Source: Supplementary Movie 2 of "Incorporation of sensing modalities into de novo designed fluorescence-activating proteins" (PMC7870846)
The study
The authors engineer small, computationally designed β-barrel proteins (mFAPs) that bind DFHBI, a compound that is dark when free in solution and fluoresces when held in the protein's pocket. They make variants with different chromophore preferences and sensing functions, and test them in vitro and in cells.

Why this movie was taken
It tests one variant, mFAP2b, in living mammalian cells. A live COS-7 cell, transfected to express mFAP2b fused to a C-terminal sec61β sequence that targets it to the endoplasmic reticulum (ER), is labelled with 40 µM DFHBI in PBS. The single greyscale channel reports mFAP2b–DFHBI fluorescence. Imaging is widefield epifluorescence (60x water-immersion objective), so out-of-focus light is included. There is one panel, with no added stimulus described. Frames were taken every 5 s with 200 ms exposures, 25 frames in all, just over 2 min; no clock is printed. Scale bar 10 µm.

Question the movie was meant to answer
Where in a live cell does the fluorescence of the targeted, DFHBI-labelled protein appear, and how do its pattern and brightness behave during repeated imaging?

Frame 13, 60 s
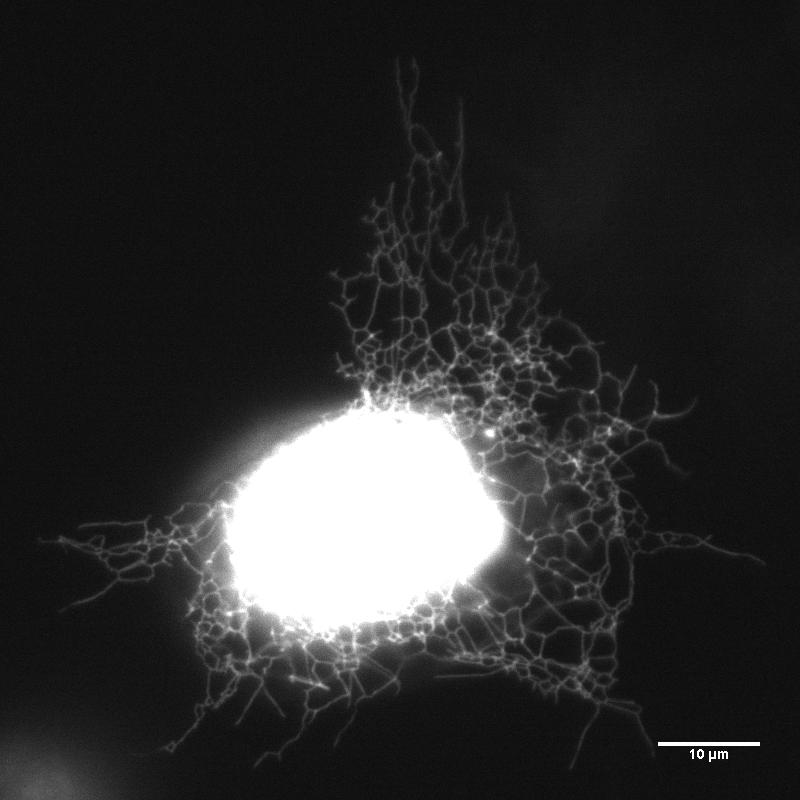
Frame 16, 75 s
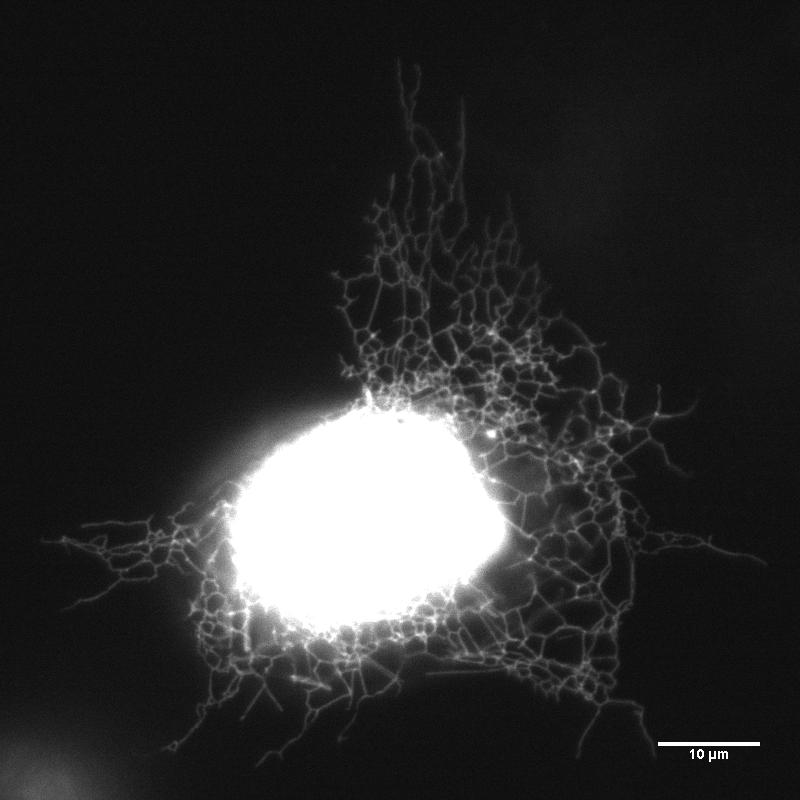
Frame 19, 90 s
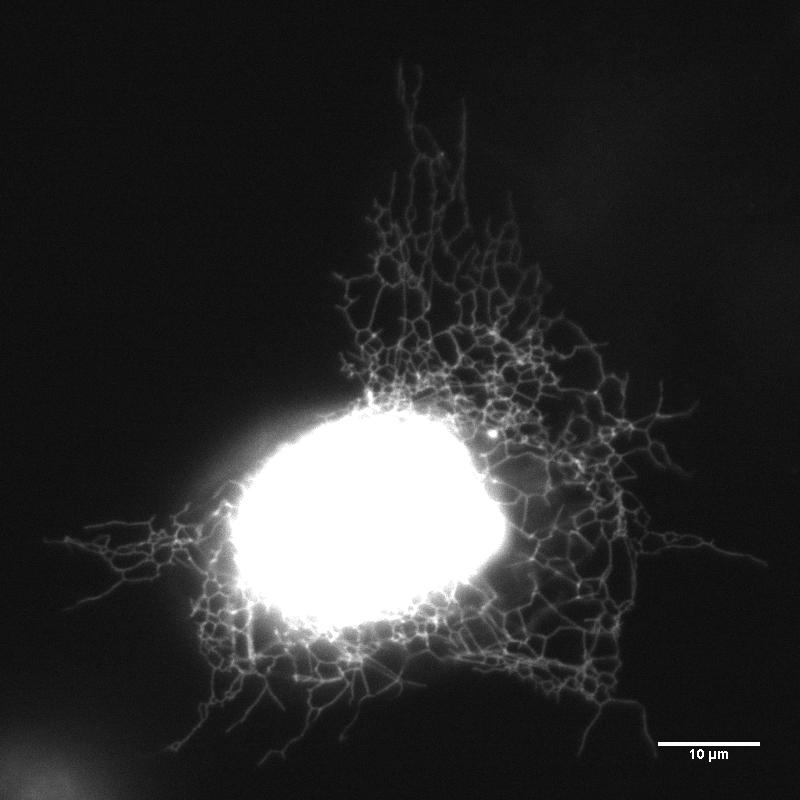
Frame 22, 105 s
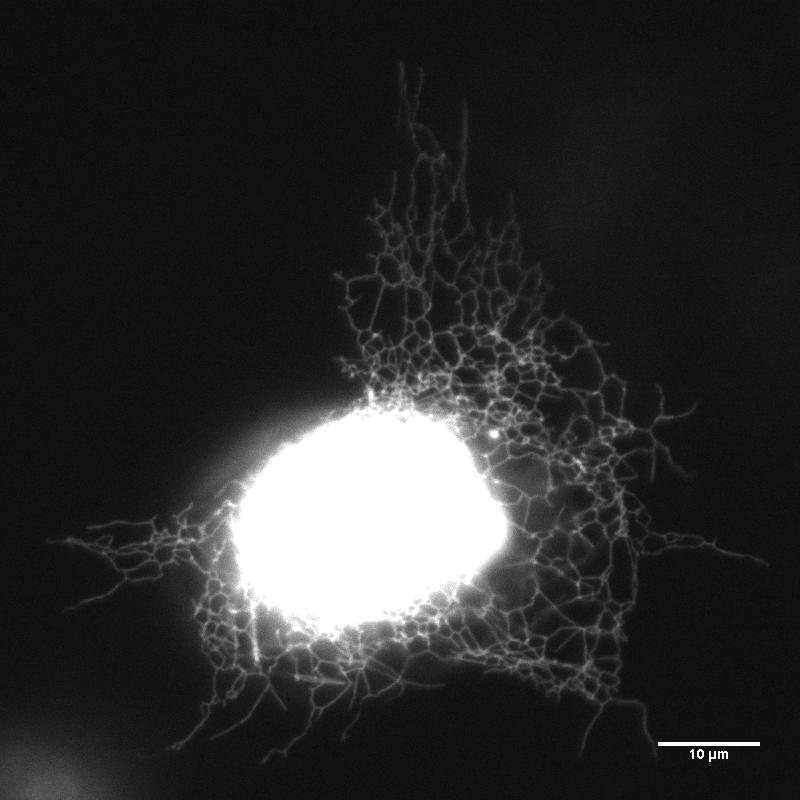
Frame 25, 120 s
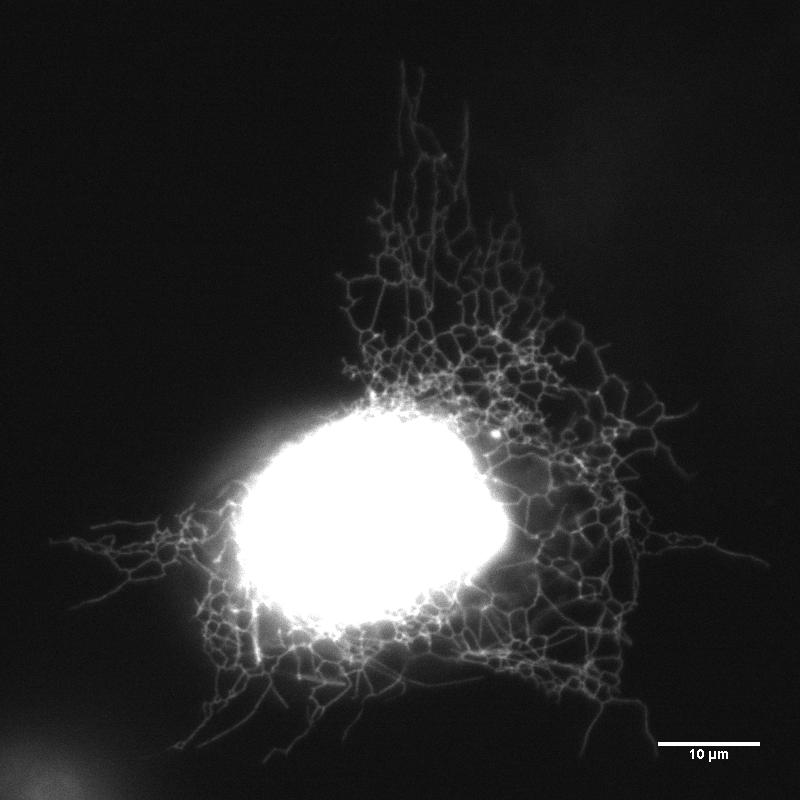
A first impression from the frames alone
A thick, straight, bright ER strand forms along an existing thin tubule and keeps lengthening while the cell body edge beside it recedes. Seen: a thin tubule beside a gap becomes much brighter and thicker from about 65 s. The thickening extends outward and stays straight to 120 s, while neighbouring tubules stay thin and curved. Also seen: over the movie, the near edge of the saturated body shifts away from the narrow process by roughly half a micrometre more than landmarks in the network do, so the strand forms where the body is pulling back. Established: small-tag sec61β overexpression can bundle ER along microtubules in COS-7 (PMC6019657, cited in my notes). Inference: the strand could be a second tubule growing along the first, a local microtubule-ER bundle, a narrow sheet fed with membrane from the dense perinuclear ER, or membrane straightened by tension as the body moves. A local tubule-to-thick-strand conversion within a minute, in an otherwise unbundled network, is not explained by the background.

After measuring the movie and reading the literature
Thick blunt ER rod emerges beside thin tubule
In one living monkey kidney cell, a straight, blunt-ended strand of endoplasmic reticulum two to four times brighter per unit length than a thin tubule grows out from the dense ER near the nucleus, swings free of the thin tubule beside it and then meets it again; what it is made of cannot be told.

The tests that would name this structure cannot be run here: there is no microtubule, mitochondrial or sheet marker, no z-stack and no super-resolution. What follows is one rod in one cell, with a second, different rod nearby.

The ER at the edge of a COS-7 cell is normally a net of single thin tubules. In this movie something thicker appears at the lower left of the saturated perinuclear region. Between frames 12 and 19 its fitted signal per unit length rises from 149 to about 700, and its width from 3.7 to 5.7 px (about 0.1 µm/px). A fit-free sum gives a smaller, uneven rise, from about 110-156 to 353-373 for the free rod and 406-596 later. Ordinary tubules have a median of 135 (211 segments), and a neighbour stays at 87-93 throughout. So the brightening is local and real, though its size depends on the method.

The first reader's account needs three changes. The thin tubule does not simply swell: at frames 16-18 a blunt rod lies beside it, 0.7 µm away at frame 18, and they coincide again at frame 19. Growth is brief: 0.075 µm/s to frame 18, then 0.015 µm/s. And the body is not pulling away locally. Its edge moves 16-17 px against 11-12 px for distant network, but the adjoining network moves 17-20 px, and the edge speed never changes.

A second rod, missed by the first reader, grows from a bright dot at frames 9-12. Over its first 1.5 µm or so it fits two lines at frames 15-17, a pattern in 0 of 211 ordinary segments; but the lines converge, and a thin tubule meets it there, so a merging tubule may explain it. Rod 1 does not show two lines in most frames; at frames 18, 23 and 25 one broad line fits better.

I therefore hold a tubule bundle only as the leading guess (40%), with a narrow sheet at 30% and an ER-wrapped organelle at 20%. Any role of microtubules, motors or the sec61β construct is inference.

It was seen in 1 of 2 COS-7 cells; the other cell has only thin straight lines. The source paper does not discuss it in the passages and figures read. ER bundling by overexpressed sec61β in COS-7 is known, as is ER tubule sliding on microtubules. What remains new is a single time course, worth a modest score.

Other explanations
1. Narrow ER sheet or ribbon, about 30%. For: rod 1 is mostly one broad line 0.5-0.6 µm wide; a strip seen flat carries more membrane per length than a tubule (inference). Against: blunt, straight, nearly constant width. Untested.

2. An organelle such as a mitochondrion moving out with ER wrapped round it, about 20%. For: blunt, stiff, about 0.5 µm wide, swings as one body; mitochondria can move with ER tubules (PMC11318672). Against: rod 2 lengthens from a dot over about 10 s; no mitochondrial channel to test it.

3. Focus or tilt, about 6%. Against: flat neighbour brightness and width and a progressive tip. No z-stack, so a local tilt is not fully excluded.

4. Tension straightening the tubule as the body recedes, about 3%. Against: thin tubule persists beside the rod; local network moves with the body; constant edge speed.

5. Display, bleaching or frame artefact, about 1%.

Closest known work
Nearest: PMC6019657 (opened). Overexpressed untagged or small-tagged sec61β bundles ER with microtubules in COS-7, also in live cells; RFP-sec61β does not. Same: cell type, sec61β, thick ER strands. Differs: most of that ER is swirl-like thick tubules; here two local rods form in seconds within a thin network, microtubules unseen, and mFAP's effect untested. What is left as new: only the time course in one cell, a thick blunt rod emerging beside a thin tubule, swinging off and meeting it again.

PMC7090928 (opened): ER tubules sliding along existing microtubules is described as the major ER motility in cultured cells. Differs: single membrane tubes in vitro in the passages read.

PMC6314542 (opened): live STED in COS-7; ordinary light microscopy can mistake dense tubules for sheets. No matching event in passages read.

PMC11318672 (opened): mitochondria hitchhiking on ER tubules; supports a rival.

PMC8355327, PMC8732269, PMC5705721 (no keyword match): opened by keyword; no matching event found.

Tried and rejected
Recession or tension as cause. Focus or brightness change. Two-tubule count for rod 1: not supported in most frames; an earlier f17-18 fit in a check used a line that missed part of the rod. Full-length doublet in rod 2: not found; only near the dot end. Exact fold increase: differs between fit and flank-subtracted sum. Phase-correlation drift: unreliable, replaced by template tracking. Faint line collinear with rod 2: by eye only, not measurable in averages. Dot total signal: contaminated by crossing tubules. Thick rods in Movie 1: none found.

